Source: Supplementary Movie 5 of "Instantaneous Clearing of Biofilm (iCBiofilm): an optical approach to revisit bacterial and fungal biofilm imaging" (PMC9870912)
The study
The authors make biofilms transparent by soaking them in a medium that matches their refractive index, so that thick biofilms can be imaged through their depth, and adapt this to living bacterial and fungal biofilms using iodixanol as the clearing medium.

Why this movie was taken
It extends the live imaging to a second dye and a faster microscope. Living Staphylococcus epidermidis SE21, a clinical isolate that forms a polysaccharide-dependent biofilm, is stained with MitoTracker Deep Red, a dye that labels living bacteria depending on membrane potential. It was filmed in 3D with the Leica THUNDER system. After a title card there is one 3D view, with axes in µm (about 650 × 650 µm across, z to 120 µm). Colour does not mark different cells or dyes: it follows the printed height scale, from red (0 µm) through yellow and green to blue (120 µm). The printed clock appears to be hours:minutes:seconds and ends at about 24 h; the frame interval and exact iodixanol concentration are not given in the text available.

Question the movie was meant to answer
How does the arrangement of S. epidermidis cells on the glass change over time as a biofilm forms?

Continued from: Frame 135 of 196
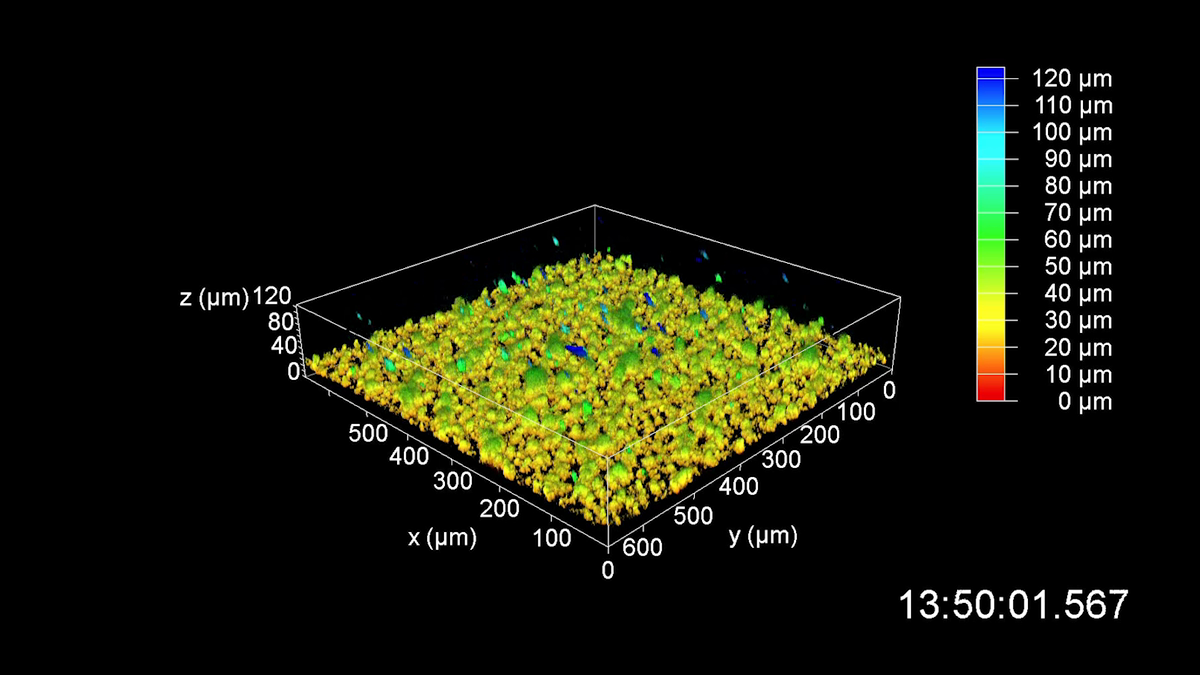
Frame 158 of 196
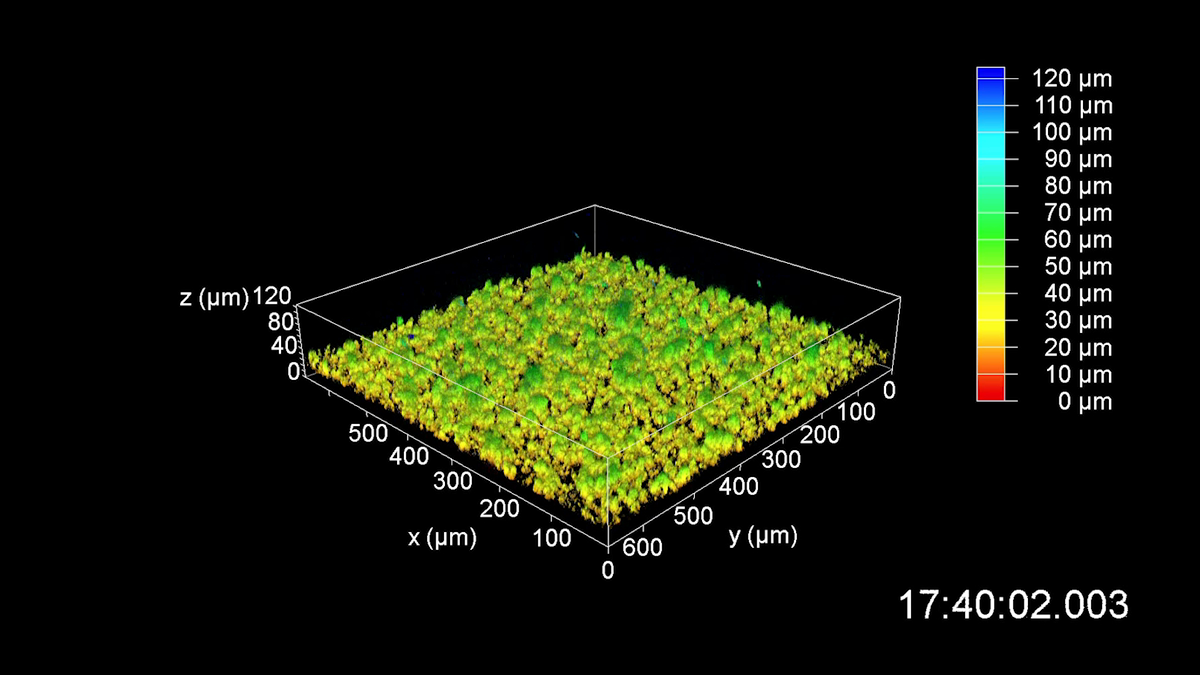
The SE21 biofilm keeps thickening gradually while the liquid above it clears of stained clumps. Between 13 h 50 min and 17 h 40 min, much of the surface rises from about 30-35 to 35-45 µm. More domes reach 45-55 µm at established sites, which fits slow division with daughters retained by PIA and adhesins. The central aggregate gains only about 2 µm and no longer dominates: the clump that settled at 2 h and the mound beyond it now stand near 60 µm, slightly above it. Its size may limit nutrient supply or favour shedding. In the same study's unstained SE21 recording, a tall starting aggregate is likewise caught by the rising layer, which makes a pure dye effect less likely.

Suspended MitoTracker-positive clumps stay common until about 15 h, then dwindle from about forty in view to about six. They may have settled and added to the layer, been shed less often, or remained but depolarized as nutrients ran down. No landing is visible, and the biofilm's own brightness has barely changed, so a general loss of energized cells is not yet apparent.

Some gaps narrow but others persist, so the layer stays porous to the dye signal. Signal turns sparse and grainy at the field corners; this may be uneven illumination or processing, so I would not call it detachment.

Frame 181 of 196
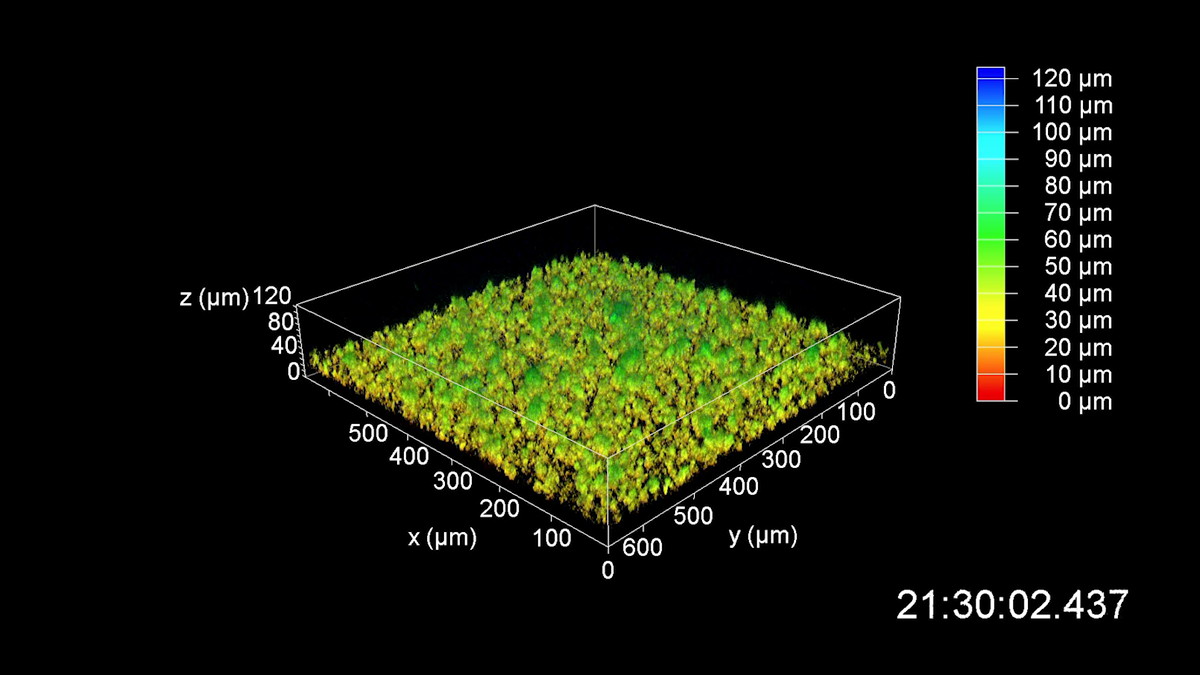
The SE21 biofilm has largely stopped thickening and appears to be entering a plateau. Between 17:40 and 21:30 the domes keep their sites and the typical surface stays near 40 µm. The tallest landmarks are the mound beyond the central aggregate and the clump that settled at 2 h, both near 60 µm, with the central aggregate itself slightly lower. Division has probably slowed as nutrients and oxygen run down, or is balanced by shedding.

MitoTracker signal meanwhile becomes gradually duller, by about a tenth, and grainier, and fine dark gaps multiply in the low areas between domes and toward the field edges. Falling membrane potential in starved cocci would do this, as would dye diluted by division or bleached by repeated imaging. The study's other two MitoTracker-stained biofilms, MR23 and MR4, dim even more late in their recordings, so this is a recurring feature of such recordings and not special to SE21; their cause is equally unknown. Cell loss is also possible: in other work, staphylococcal phenol-soluble modulins open channels in biofilms [PMC4244807]. However, the slow, widespread change with domes intact fits weakening signal better than detachment of whole clumps.

Only occasional suspended clumps appear until about 19:30, then almost none, so large-scale shedding is not evident.

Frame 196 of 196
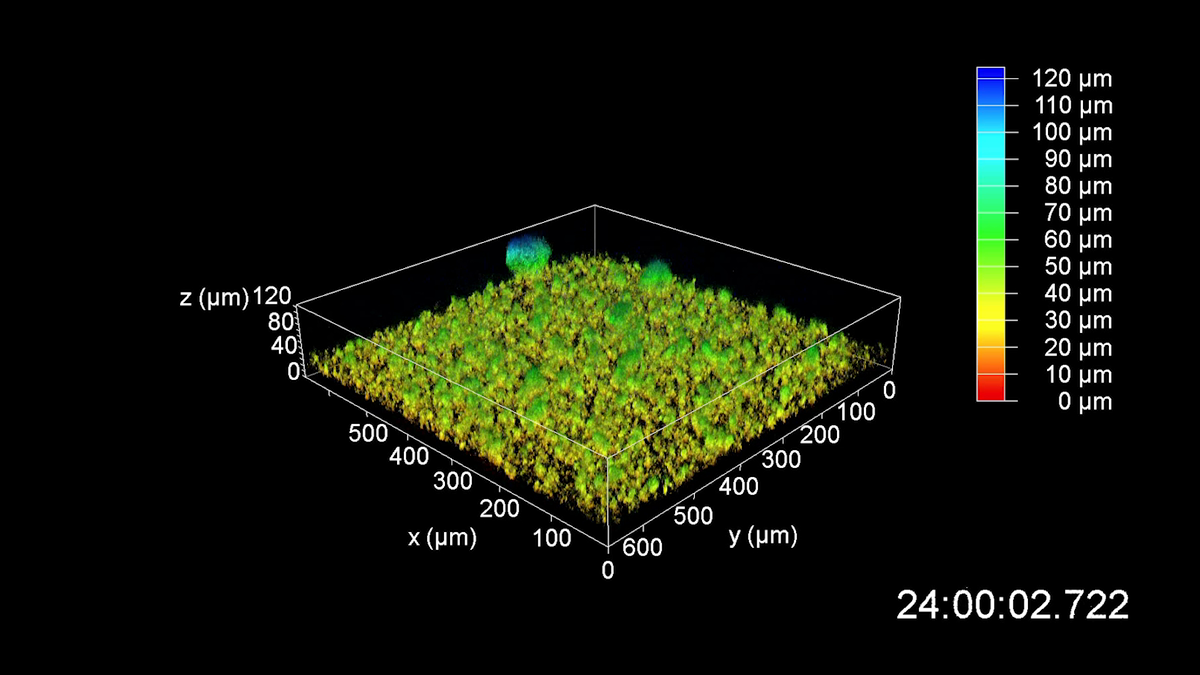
The SE21 biofilm stays at its plateau, but large clumps now arrive from outside the local layer. A MitoTracker-positive clump roughly 45 µm wide, absent at 23:20, sits at the far edge by 23:30, its top near 85 µm. A larger one, about 60 µm wide and reaching some 110 µm, is absent at 23:50 and present nearby at 24:00. Division could not build either within 10 min, so they are probably cohesive pieces of biofilm, held by PIA and adhesins, shed elsewhere or formed in the liquid. The first stays put for half an hour while its top slips to about 80 µm, which suggests settling; the second is seen too briefly to tell whether it has attached. No matching hole opens in the layer, so their source is probably outside the field.

The resident domes keep their places while their signal becomes slightly duller and gappier, still consistent with weakening membrane potential, dye loss or some cell loss. Over 24 h, scattered cocci have become a merged, domed but porous biofilm, apparently mainly through growth in place, with occasional arrivals adding abrupt relief.

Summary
SE21 cocci cannot swim, so they build a biofilm by adhering, dividing and keeping their daughters, probably with PIA and surface proteins. MitoTracker Deep Red enters energized cells, not matrix, and may stay bound afterwards. At 0 h, scattered cells or small clusters lay at one level, probably the glass, around one preformed aggregate about 20 µm taller. Their signal rose briefly, then mostly faded within 1 h, through detachment, depolarization, dye loss or display effects. From about 2 h microcolonies brightened at fixed positions, and from 3 to about 7.5 h stained area grew exponentially, doubling every 65-70 min. Spreading then slowed, and by 10 h many neighbours touched. From 10 h to about 17:40 the merged layer thickened, with much of its surface reaching 35-45 µm on the scale, perhaps 15-25 µm above the glass. Height then levelled off, while signal became duller and gappier, consistent with weaker membrane potential, dye loss or some cell loss. Stained clumps in the liquid became commoner after 6 h, peaked near 12 h and dwindled after 15 h. Two large clumps appeared at the far edge at 23:30 and 24:00, each within one 10-min interval.

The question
The cells change from a sparse, nearly flat scatter into separate microcolonies, then into a merged, domed layer with persistent dark gaps. They spread mainly sideways until neighbours meet, then stack upward. Many domes keep their sites, so growth in place probably dominates, with occasional arrivals. The movie answers the question clearly at colony scale: scatter at frame 52, microcolonies at 79, expansion and merging at 98-112, thickening at 135-158, plateau at 181 and late arrivals at 196. It answers only partly at cell scale, because divisions and individual cocci are unresolved, the doubling of stained area is not a division time, gaps may hold matrix or unstained cells, and z blur limits heights.

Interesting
First, the central aggregate stayed near 50 µm from about 3 to 10 h and gained only a few µm afterwards, while a clump that settled at 2 h climbed to about 60 µm and overtook it. The study's unstained SE21 recording also shows a rising layer catching a tall aggregate. Nutrient limitation or shedding may restrain old aggregates, but size alone does not explain the difference, and blur makes me only moderately confident. Growth reporters, oxygen sensors and altered flow could test this.

Second, suspended clumps peaked before thickening stopped, then almost vanished, and the layer dimmed later. I am confident of the sequence, not the cause: shedding may have fallen, clumps may have settled, or starvation may have depolarized cells. The other MitoTracker-stained biofilms in the study also dim late, so dye and light effects need excluding. A constitutive fluorescent protein alongside MitoTracker, fresh medium, sampling of the liquid, and wells imaged only at the end would separate these.

Third, clumps about 45 and 60 µm wide each appeared within 10 min. They are too large for local growth, so they probably came from elsewhere and could spread biofilm as ready-made pieces. Arrival is fairly certain, attachment of the larger one is not. Longer, wider imaging, mixed differently labelled populations and *ica* mutants could test origin, adhesion and PIA dependence.

